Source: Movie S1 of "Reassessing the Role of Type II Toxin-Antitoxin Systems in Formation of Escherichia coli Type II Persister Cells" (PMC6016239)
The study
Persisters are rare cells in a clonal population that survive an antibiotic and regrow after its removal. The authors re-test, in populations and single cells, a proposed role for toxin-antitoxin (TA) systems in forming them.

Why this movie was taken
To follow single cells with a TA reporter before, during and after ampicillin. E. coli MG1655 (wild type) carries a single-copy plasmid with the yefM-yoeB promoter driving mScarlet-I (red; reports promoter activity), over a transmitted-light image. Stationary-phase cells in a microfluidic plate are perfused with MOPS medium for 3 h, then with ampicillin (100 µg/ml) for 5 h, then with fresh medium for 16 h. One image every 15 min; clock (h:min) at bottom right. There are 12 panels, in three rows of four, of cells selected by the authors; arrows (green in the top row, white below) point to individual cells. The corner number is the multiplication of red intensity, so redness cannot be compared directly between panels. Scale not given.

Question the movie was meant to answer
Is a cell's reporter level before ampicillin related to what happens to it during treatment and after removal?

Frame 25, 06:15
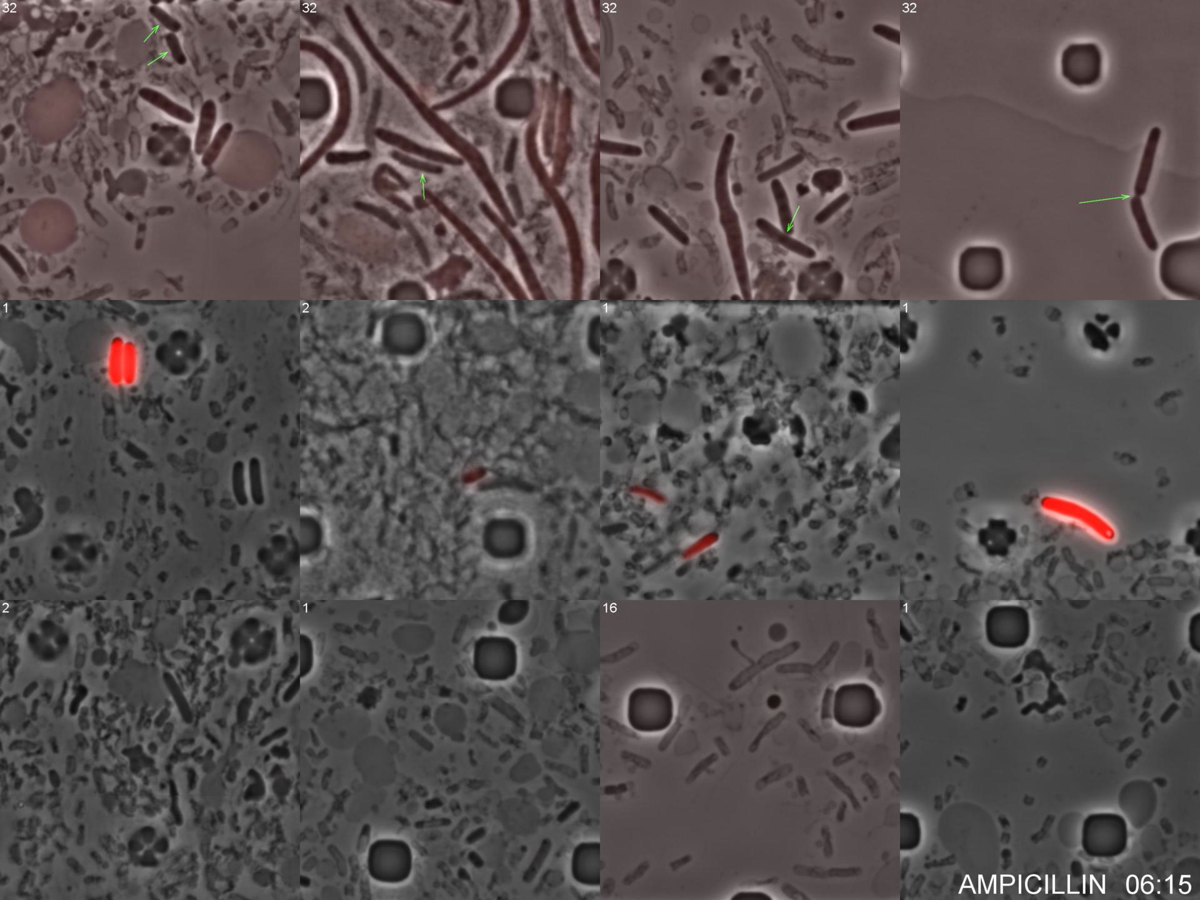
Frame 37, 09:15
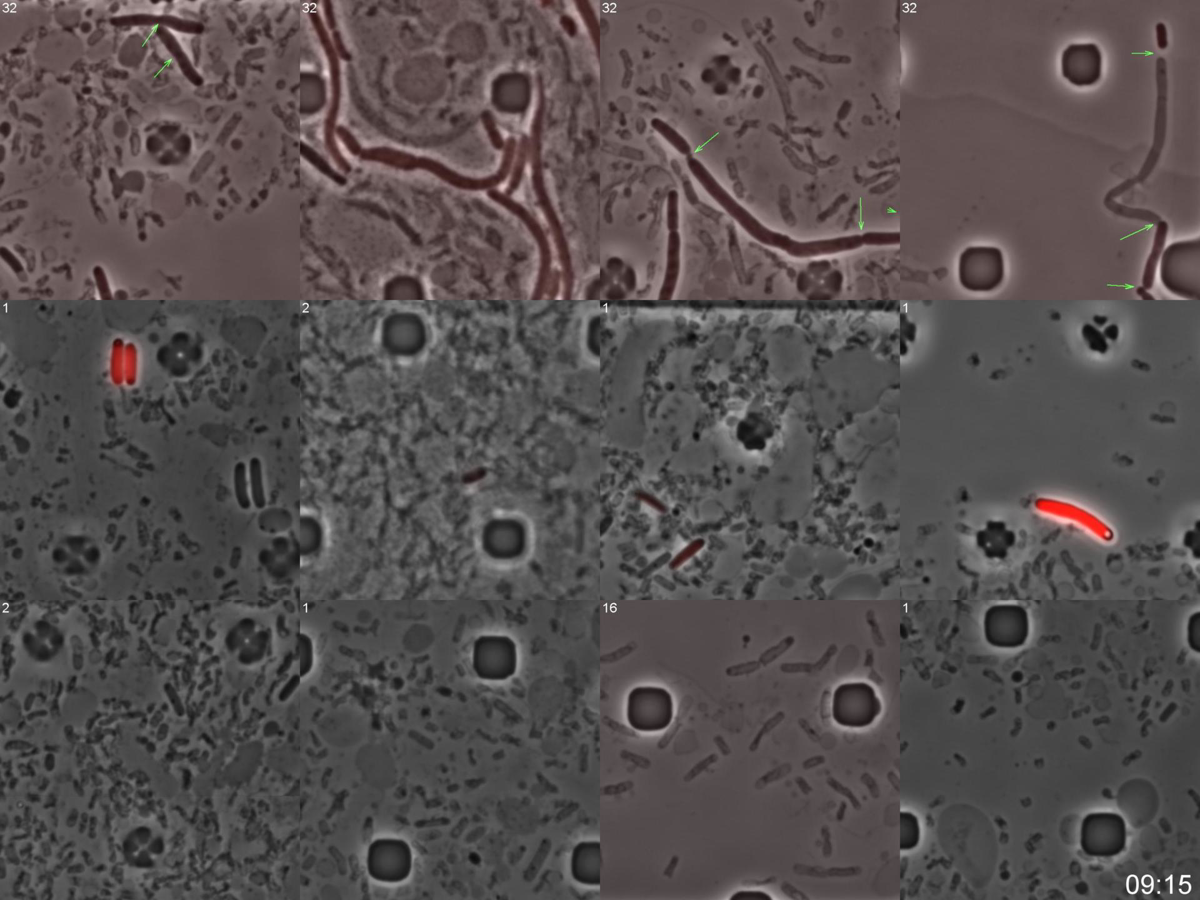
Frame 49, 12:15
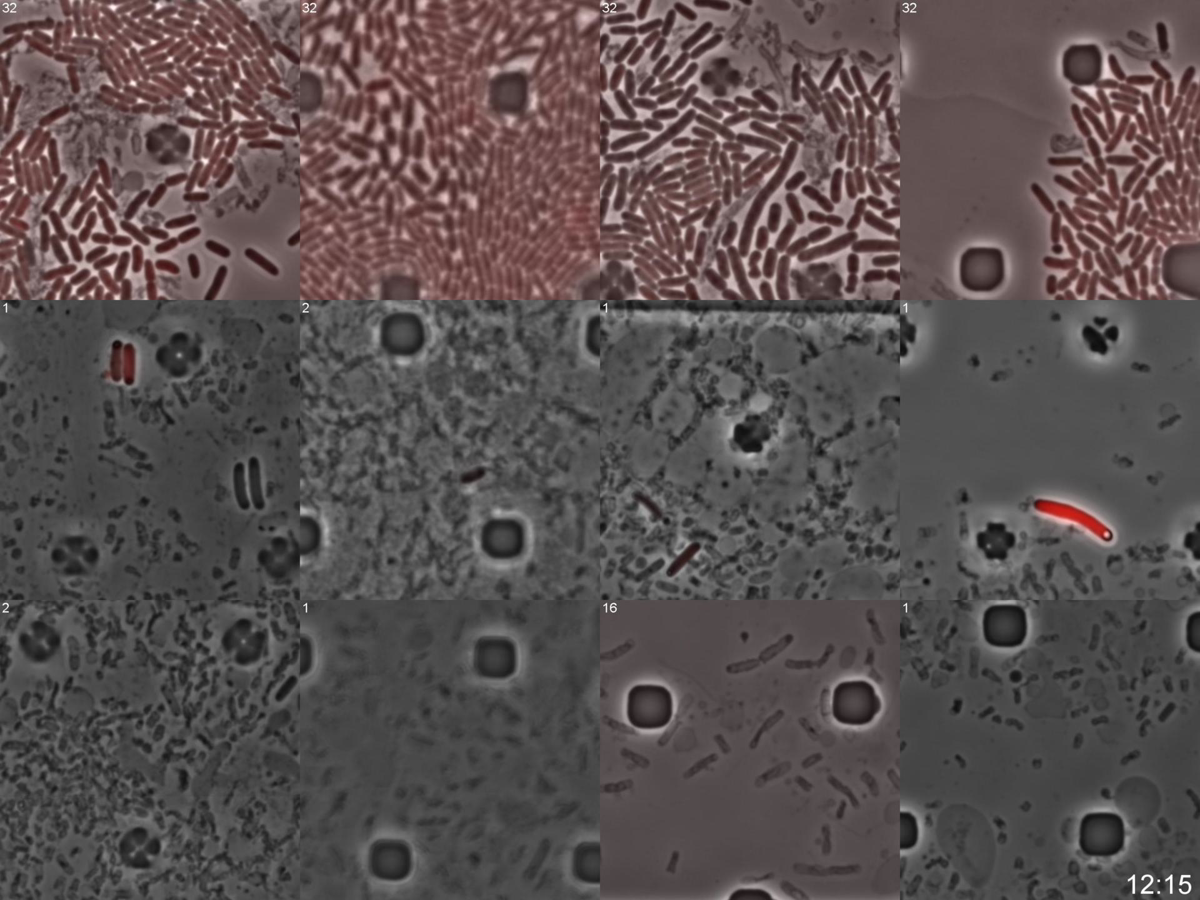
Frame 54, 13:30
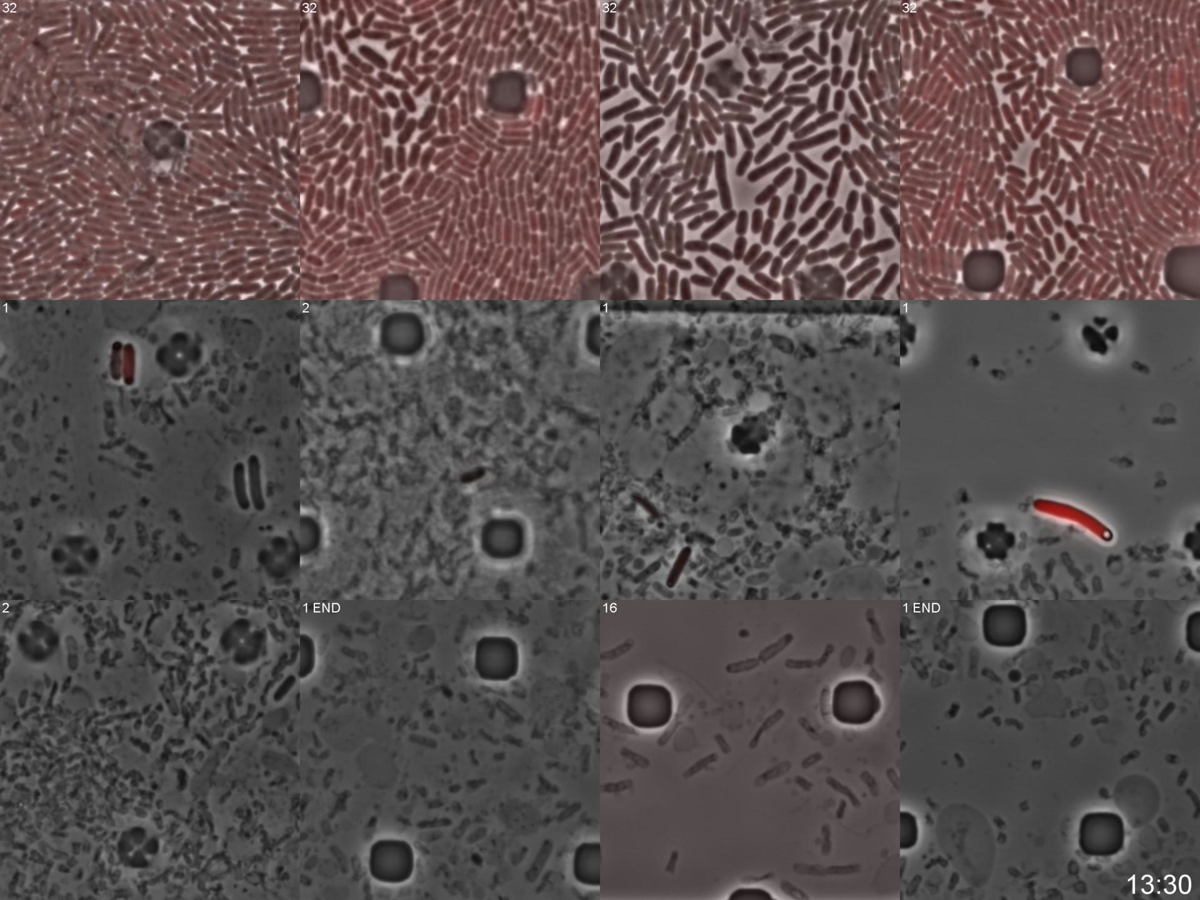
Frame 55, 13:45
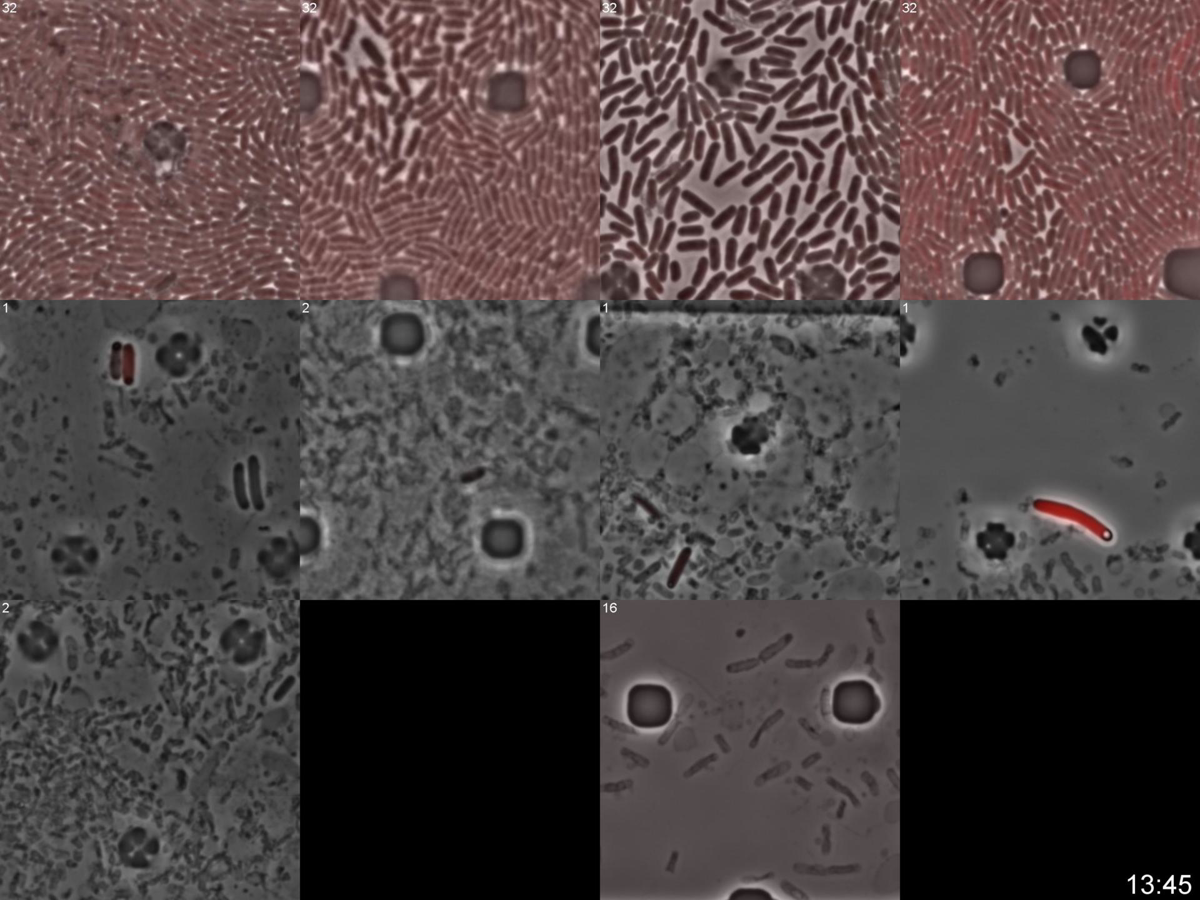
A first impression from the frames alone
A sharp refractile spot forms at one pole of the non-growing, high-reporter cell during ampicillin and persists to the end. In the close-ups this pole looks uniform or nearly so at 05:00-05:30. It shows a small pale point at 06:15 and a clear white spot by 07:00. The spot then stays at the same pole to 24:00, becomes more distinct with a dark rim, and shows no visible reporter. The rest of the cell stays phase-dark, keeps its length and dims slowly. The notes call this cell intact and inert and do not mention the spot. Ghost interiors here are about as pale as the background, whereas this spot is brighter than the background, which fits a strongly refractile body (polar protein aggregate or inclusion) or a lensing bleb. A polar gap where the cytoplasm pulled away from the wall is the main alternative. A polar aggregate would connect very strong expression, energy loss and failure to wake. A gap would mark envelope failure without lysis. The choice between these is inference.

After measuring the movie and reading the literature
A shiny polar body in one surviving bacterium
One of six very bright reporter cells that outlasted ampicillin without regrowing built up a shiny, reporter-poor body inside one end, probably a dense clump like those known from dormant bacteria, though its composition and cause were not tested.

What the movie cannot test comes first. There is no aggregate marker, membrane dye, viability stain or second focal plane, so the nature and cause of the spot are inference. And the claim does not generalise: of six unlysed high-reporter cells I could follow, one has a strong bright polar spot, one a weak late one, two have dark polar bodies and two have none. Neither of two reporter-dim survivors has a bright spot, though their poles are darker than their middles.

In the one strong case the observation is real. In transmitted light alone a round spot sits inside one pole. It rises from 0.91 of background at 04:30 to 1.64 at 07:00 and 2.42 at 24:00, and widens from about 4 to 5.9 pixels in a cell about 10 wide. The first reader's onset is late: the spot is present in the first sharp frame after seven blurred ones, and absent up to 02:30. It may have begun before or after ampicillin arrived at 03:00; most of its growth came after. Nor was the cell inert: it lengthened by half before ampicillin, without dividing, went from 73 to 84 pixels between 04:30 and 09:00, and then stopped.

Red adds to grey in this overlay. Between frames 46 and 71 the spot holds 0.29-0.43 of mid-cell reporter and about half that of the opposite pole. Later, with little signal left, it equals or exceeds the opposite pole. Reporter is depleted, not shown absent.

In a simple simulation, watery holes and gaps never exceeded 1.3 times background or outshone the halo; the late spot does both. Dense inclusions can reach such brightness, but many simulated ones are dark, and the early frames fit a small hole equally well. The distal rim, nearly as dark as cytoplasm, speaks against a gap. I put a dense body at about 70%, without choosing firmly between protein and a storage granule.

The paper reports this fate class and its contrast loss. I found no mention of the spot in the passages read or in Figs 4, S3 and S4. Lasting phase-bright polar foci in non-growing E. coli are known from stationary phase (PMC8858994), and so is their gradual maturation (PMC8406143). What remains is one cell in which such a body enlarges during ampicillin while the cell elongates: a new case of a known kind, of modest interest. An aggregate marker, a membrane dye and sharp frames around drug arrival would decide it.

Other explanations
Internal watery vacuole or invaginated inner membrane (about 12%): FOR round, enclosed, reporter-poor, fits early frames. AGAINST final 2.4 x background and brighter than the halo; simulated holes reach 1.30 at most.
Polar gap or plasmolysis (about 10%): FOR polar, reporter-poor, ampicillin harms the envelope. AGAINST distal rim nearly as dark as cytoplasm, and simulated gaps give pale rims and at most 1.28.
Storage granule, polyphosphate or glycogen (about 27%, counted within 'dense body'): nothing here separates it from protein.
Droplet, debris or lensing bleb on the cell (about 5%): AGAINST it stays within the outline and at one pole for 19.5 h with reporter reduced there; no z-stack, so not excluded.
Focus or clipping artefact (about 3% for the late spot): AGAINST it is in green alone with neighbours sharp from f18. Focus does hide the onset.

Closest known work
PMC8858994 (opened, passages), nearest: phase-bright, nearly always polar foci in 18-20 h stationary E. coli; they persist in non-growing cells, dissolve on regrowth, and are absent from immediate growers. Same: polar, phase-bright, lasting in a non-growing cell. Differs: starvation, foci present from the start. Left as new: one cell whose spot grows during ampicillin while the cell is still elongating, with reporter depleted.
PMC8406143 (opened, passages): IbpA foci mature gradually into phase-bright aggregates; linked to persistence and VBNC state in stationary phase, with time-lapse of single aggregates under obgE overexpression. Gradual maturation is therefore already known; the ampicillin setting and high reporter differ.
PMC5738893 (opened, passages): non-lysing and VBNC cells after ampicillin; no aggregate passage found.
PMC8085434 (opened by keyword, a check, no match).
Abstract only: PMC2957392 (mCherry-fusion aggregates; fluorescence in the body, unlike here), PMC8386018 (tip plasmolysis in envelope mutants; gap rival).

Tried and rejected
Red clipping as cause: rejected (green channel). Non-additive blending faking reporter loss: rejected. Onset at 06:15: rejected, seen at 04:30; exact onset impossible because of defocus. Generality to bright survivors: came out against (strong in 1 of 6). Specificity to high reporter: not supported; 0 of 2 dim cells had a bright spot, but 4 of 6 bright cells also lacked one and dim cells have dark poles too. A check spot values after f36 (broken mask), panel 4 'bottom' values from f60 in a check (same fault) and a check (wrong contrast sign) were discarded.

